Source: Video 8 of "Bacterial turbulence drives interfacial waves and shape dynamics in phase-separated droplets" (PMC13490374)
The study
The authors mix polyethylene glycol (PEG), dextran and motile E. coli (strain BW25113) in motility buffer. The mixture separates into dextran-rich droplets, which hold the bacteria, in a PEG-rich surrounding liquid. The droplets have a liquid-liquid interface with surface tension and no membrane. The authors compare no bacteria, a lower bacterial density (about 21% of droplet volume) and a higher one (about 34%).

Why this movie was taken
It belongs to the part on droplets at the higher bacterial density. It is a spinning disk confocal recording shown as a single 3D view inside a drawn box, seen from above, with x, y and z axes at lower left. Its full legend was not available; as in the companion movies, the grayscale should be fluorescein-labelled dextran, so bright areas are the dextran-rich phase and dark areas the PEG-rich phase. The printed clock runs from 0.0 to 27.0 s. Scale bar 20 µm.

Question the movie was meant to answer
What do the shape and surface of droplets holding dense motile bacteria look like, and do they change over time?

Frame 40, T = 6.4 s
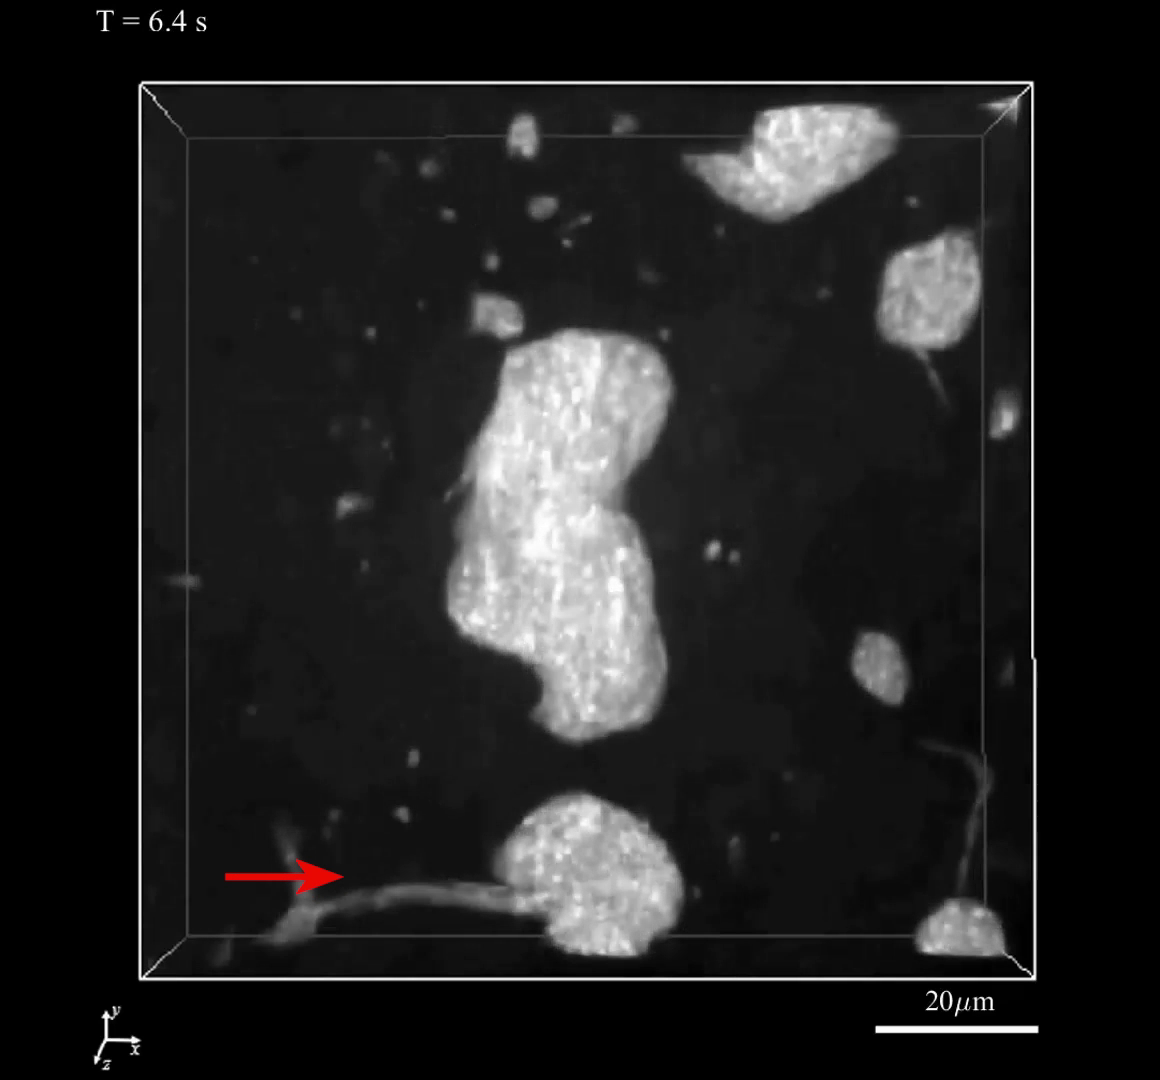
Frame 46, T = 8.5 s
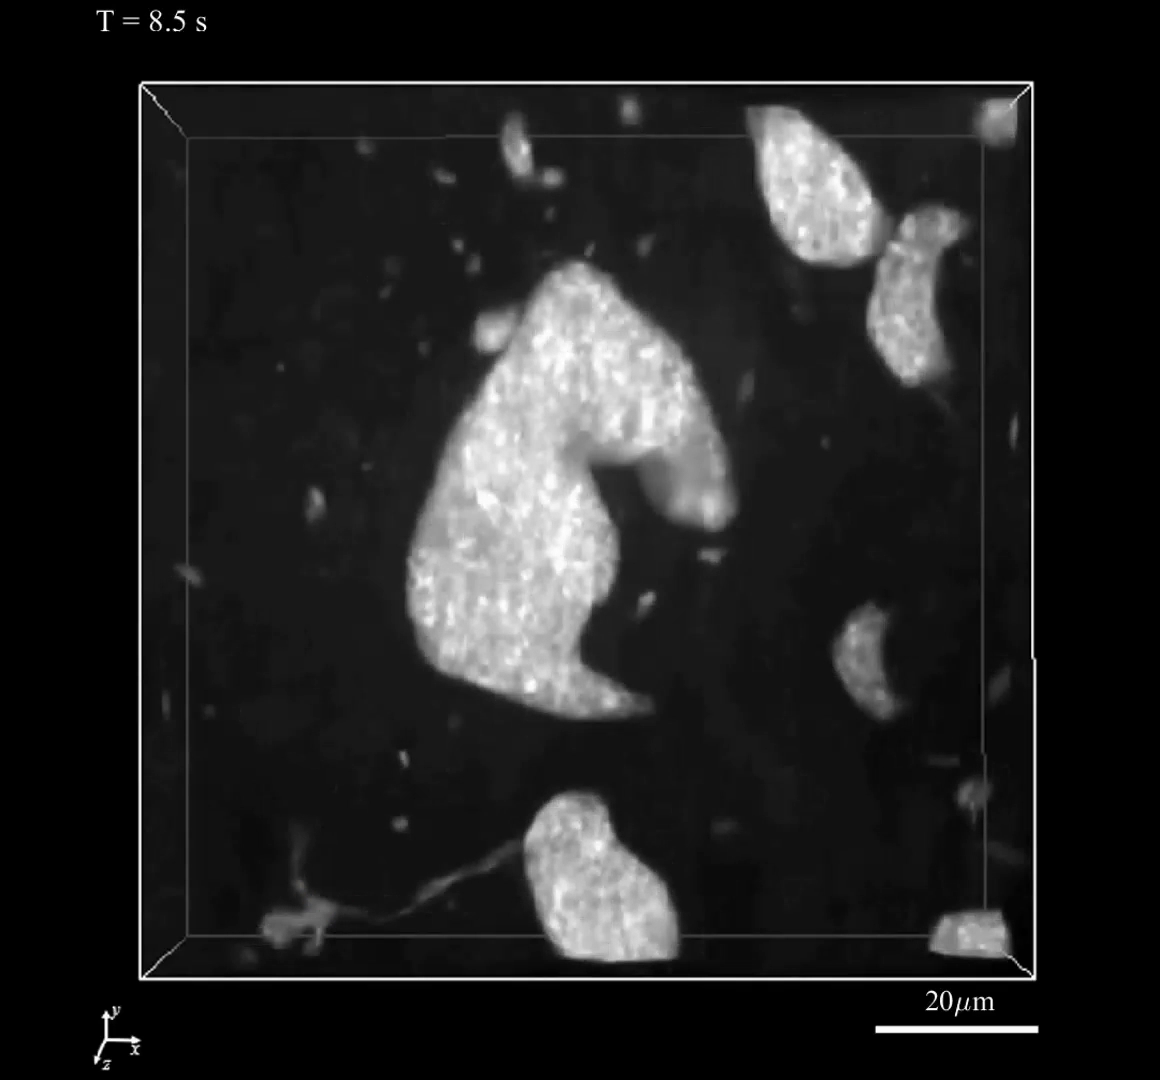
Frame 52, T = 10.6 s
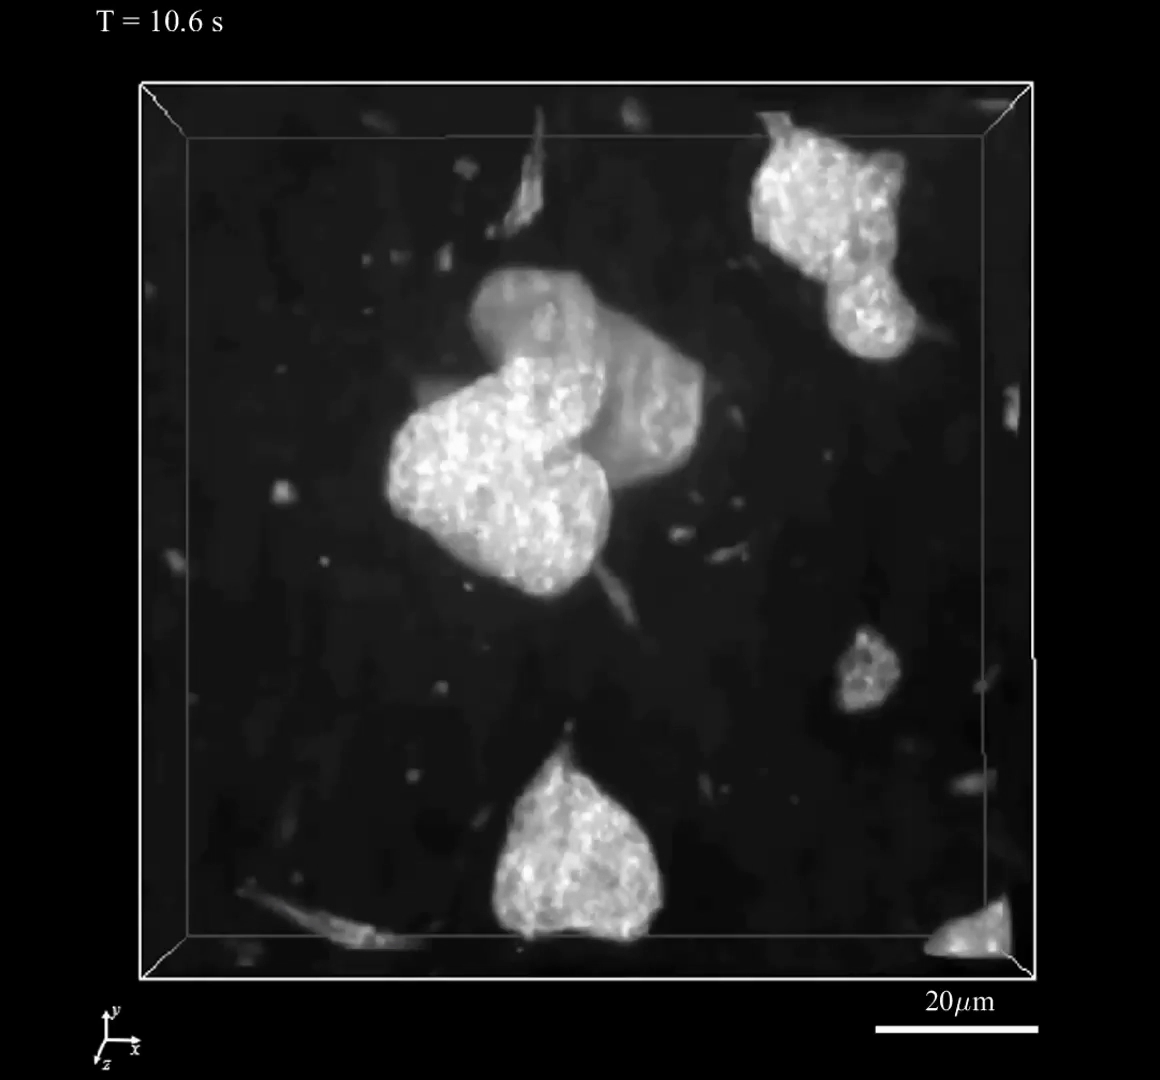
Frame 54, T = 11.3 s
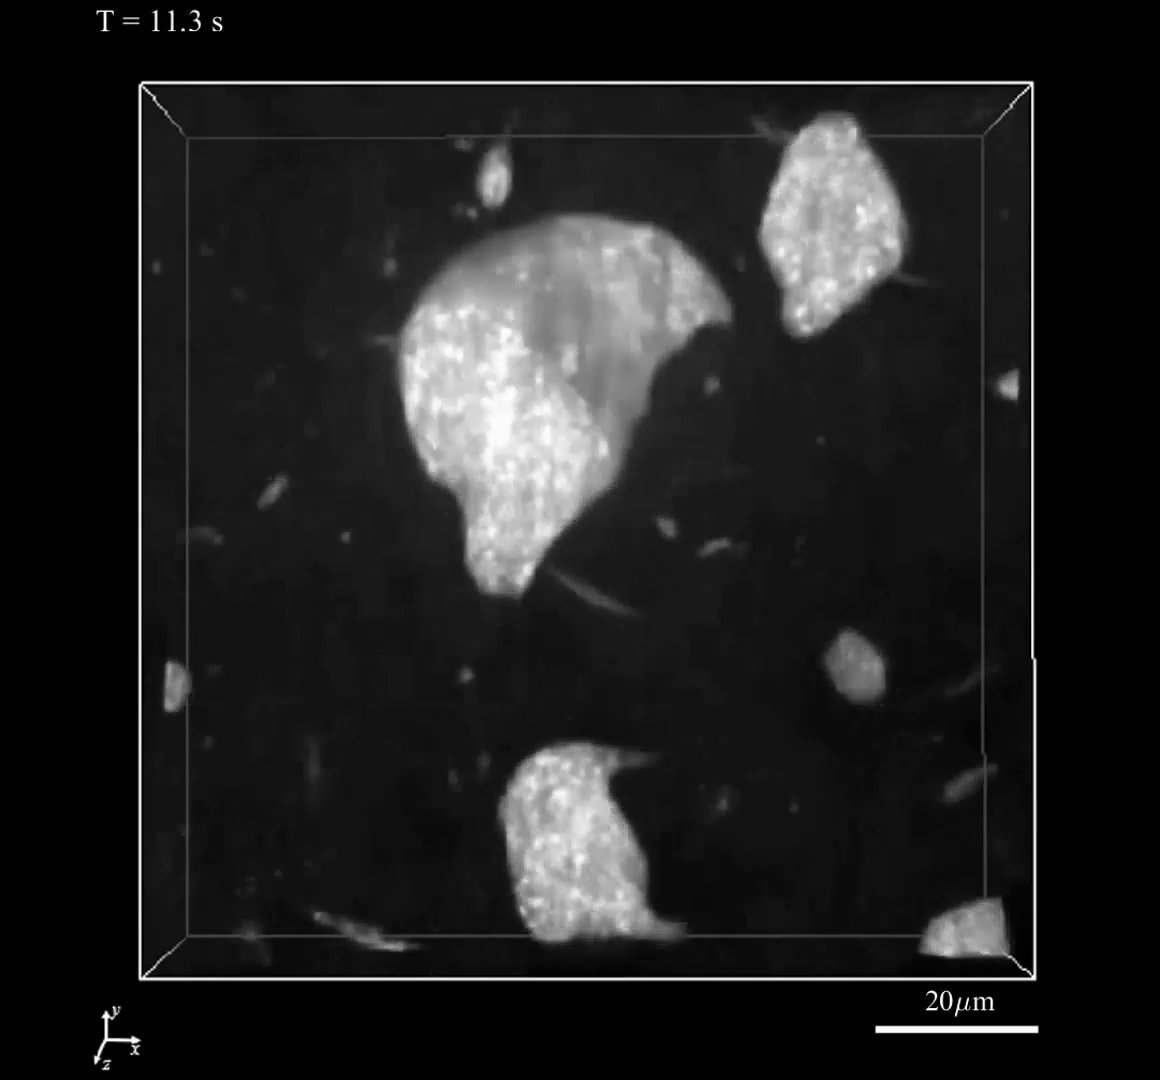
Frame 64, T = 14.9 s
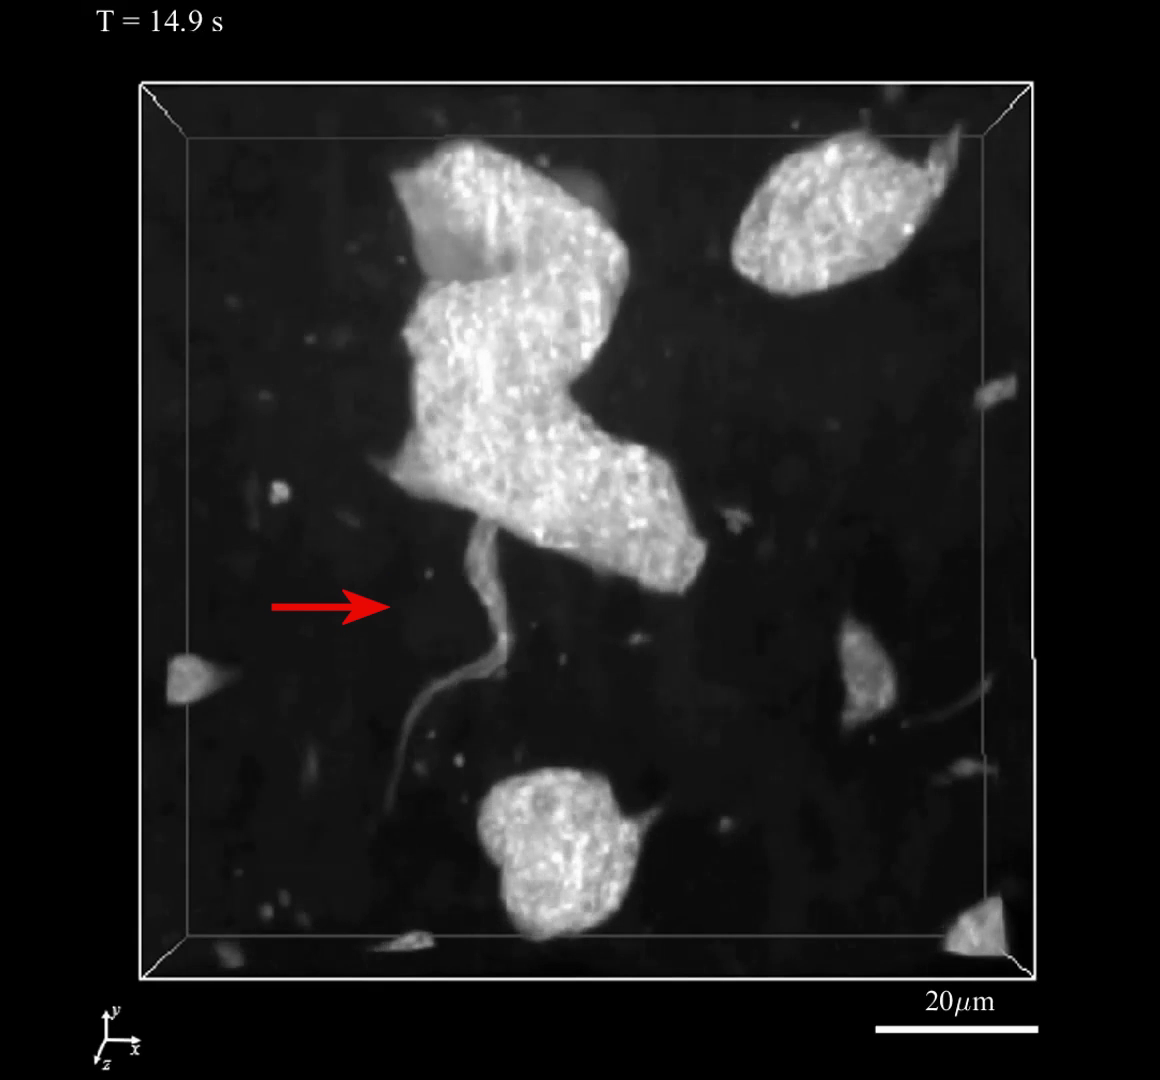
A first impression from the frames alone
The body stretches, bends and folds repeatedly, like an extensile active material. Seen: the droplet lengthens to 50–55 µm by 6.4–7.8 s, hooks and folds by 10.6 s (about 40 µm), stretches into a zigzag over 60 µm by 14.9 s, bends as a band at 19.1–19.9 s, folds at 21.3 s and becomes a bean at 23.4 s. That is about two stretch-fold rounds in 27 s. Known: dense pushers and extensile nematics are unstable to bending when aligned. Inference: aligned cells may stretch the droplet until the bend instability buckles it, with the soft interface reporting this. Two rounds in a single droplet are too few to claim a rhythm.

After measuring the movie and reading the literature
Swimming bacteria keep stretching and bending their droplet
A liquid droplet packed with swimming bacteria repeatedly stretches, bends and becomes compact again within seconds, as the source paper already describes, and in the two droplets measured we detected no stretch-then-fold order and no rhythm.

The decisive tests of the first reader's mechanism, cell orientation and flow inside this droplet, cannot be run on a dextran-only rendering. What follows concerns shape alone.

A droplet of dextran-rich liquid holding dense swimming E. coli changes shape violently over 27 s. The first reader saw it stretch, bend and fold about twice, and suggested that aligned cells stretch the droplet until it buckles, as in an extensile active material.

The shape changes are real in this one droplet. Its longest projected width goes from 45 to 57 µm at 7.8 s, drops to 42 µm at 10.7 s, reaches 63 µm at 12.8 and 14.9 s, and returns to 49 µm at 21-22 s; aspect ratio ranges from 1.26 to 2.11. Three cautions apply. The picture is a top view of a volume, and deeper lobes swing in and out, so some hooks and folds are out-of-plane movement. Projected area varies by 39%. Five clock steps repeat the previous volume, leaving 34 distinct ones. Up to four long states can be counted, so 'two rounds' is a matter of definition.

Is there a sequence? Length and midline deflection rise together, with no sign that stretching comes first. This movie is too short to settle it: a planted lag of 2.1 s is found in only a quarter of trials. An 11 s aspect-ratio peak hints at a rhythm (p 0.05-0.16). One droplet in Movie 6, followed for 61 s, shows the same stretching and hooking with no detected order or rhythm; a planted 2.1 s lag would be found there 83% of the time, a 1.4 s lag 55%, an 11 s rhythm 98%. One low-density droplet stays nearly round (mean aspect ratio 1.14).

The source paper reports this behaviour for the same condition: 'stretching and twisting' in Fig. S29, aspect ratio over time in Fig. 4b (legend read, image not opened), and alternation between elongated and nearly spherical states. In its flow series, jets lie at the growing ends and across the body where it kinks. Simulations without an explicit orientation field produce hooked and S-shaped droplets. Irregular pushing by collective flow against surface tension is the best explanation; applying it here is inference.

A bend instability of aligned cells is not excluded. The authors find alignment inside thin filaments and concede that orientation may act through the bulk flow; a reviewer asked about it. The movie gives it no specific support. This is an ordinary example of what the paper describes; only the null on order is added.

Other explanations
(a) Extensile bend instability with body-wide alignment: cells align, stretch the droplet, then buckle it. About 10% as a distinct cause; 0 of 2 droplets measured showed the order it suggests. For: E. coli are pushers (established knowledge); 11 bacteria in three protrusions lay within 8 ± 5° of the axis; the authors call the picture 'reminiscent' of simulated active nematic droplets. Against: alignment was measured in protrusions, not the body; in Movie 6 length against bend has asymmetry 0.05, p 0.88, and aspect ratio against bend leans the other way, -0.25, p 0.36. Movie 6 would detect a planted lag of 1.4 s in 55% of runs and 2.1 s in 83%, so shorter lags could be missed. Simulation without an explicit director also bends. Not excluded: the SI says orientation can enter through the negative viscosity, and a reviewer raised it.
(b) Tilting or rotation of an unchanging bent body seen in projection. Contributes; about 5% as the whole cause, since no 3D stack was available to remove it. Against: new lobes, necks and a zigzag appear and vanish.
(c) Rendering or playback artefact. Under 2% as the whole cause: five held volumes exist, but shapes change between the others, and neighbours change independently.
(d) A regular stretch-fold rhythm, separate from cause: under 10% for this droplet. For: the 11 s aspect-ratio peak, p 0.05-0.16. Against: no such peak in length, and none in Movie 6 (p 0.78-0.88), where an 11 s rhythm would be found in 98% of runs.

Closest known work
Nearest: PMC13490374 (source; text opened in part): same system, same stretching, hooking and relaxing. It gives no order of stretch and bend and no bend-instability reading; what is left as new here is only a null on order and rhythm in two droplets. PMC9407364 (opened, passages): E. coli in lipid vesicles push out tubes; same active cargo, but a membrane and few cells, no whole-body stretch-fold in the passages read. PMC10133263 (opened, passages): microtubule-kinesin in PEG/dextran droplets; same soft interface, but contractile network, vortices and no noticeable deformation. PMC10165807 and PMC9617906 (abstracts only): extensile microtubule fluids and gels with bend instability or out-of-plane buckling; no free droplet in the abstracts. Leads seen only as citations: Ruske and Yeomans 2021, 'Morphology of active deformable 3D droplets' and Zhao et al. 2024, 'Asymmetric fluctuations and self-folding of active interfaces'; neither opened.

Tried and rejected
A first mask clipped at row 150 cut off the droplet top in frames 56-72 and was redone. One script returned nothing and was rewritten. Solidity confuses lobes with bending, so a midline was used; it still takes a shortcut through folded shapes (frames 48-52, 82-86), which weakens the bend measure exactly at folds. The 10.7 s aspect-ratio peak (p 0.051) was not accepted: picked after looking, absent for length, absent in Movie 6. Reading cell alignment from body texture was rejected: dextran speckle and vertical striping do not resolve cells. Movie 7 was not used for sequence because its volumes are about 6 s apart. Held volumes were left in the a check tests and removed (interpolated) in a check.

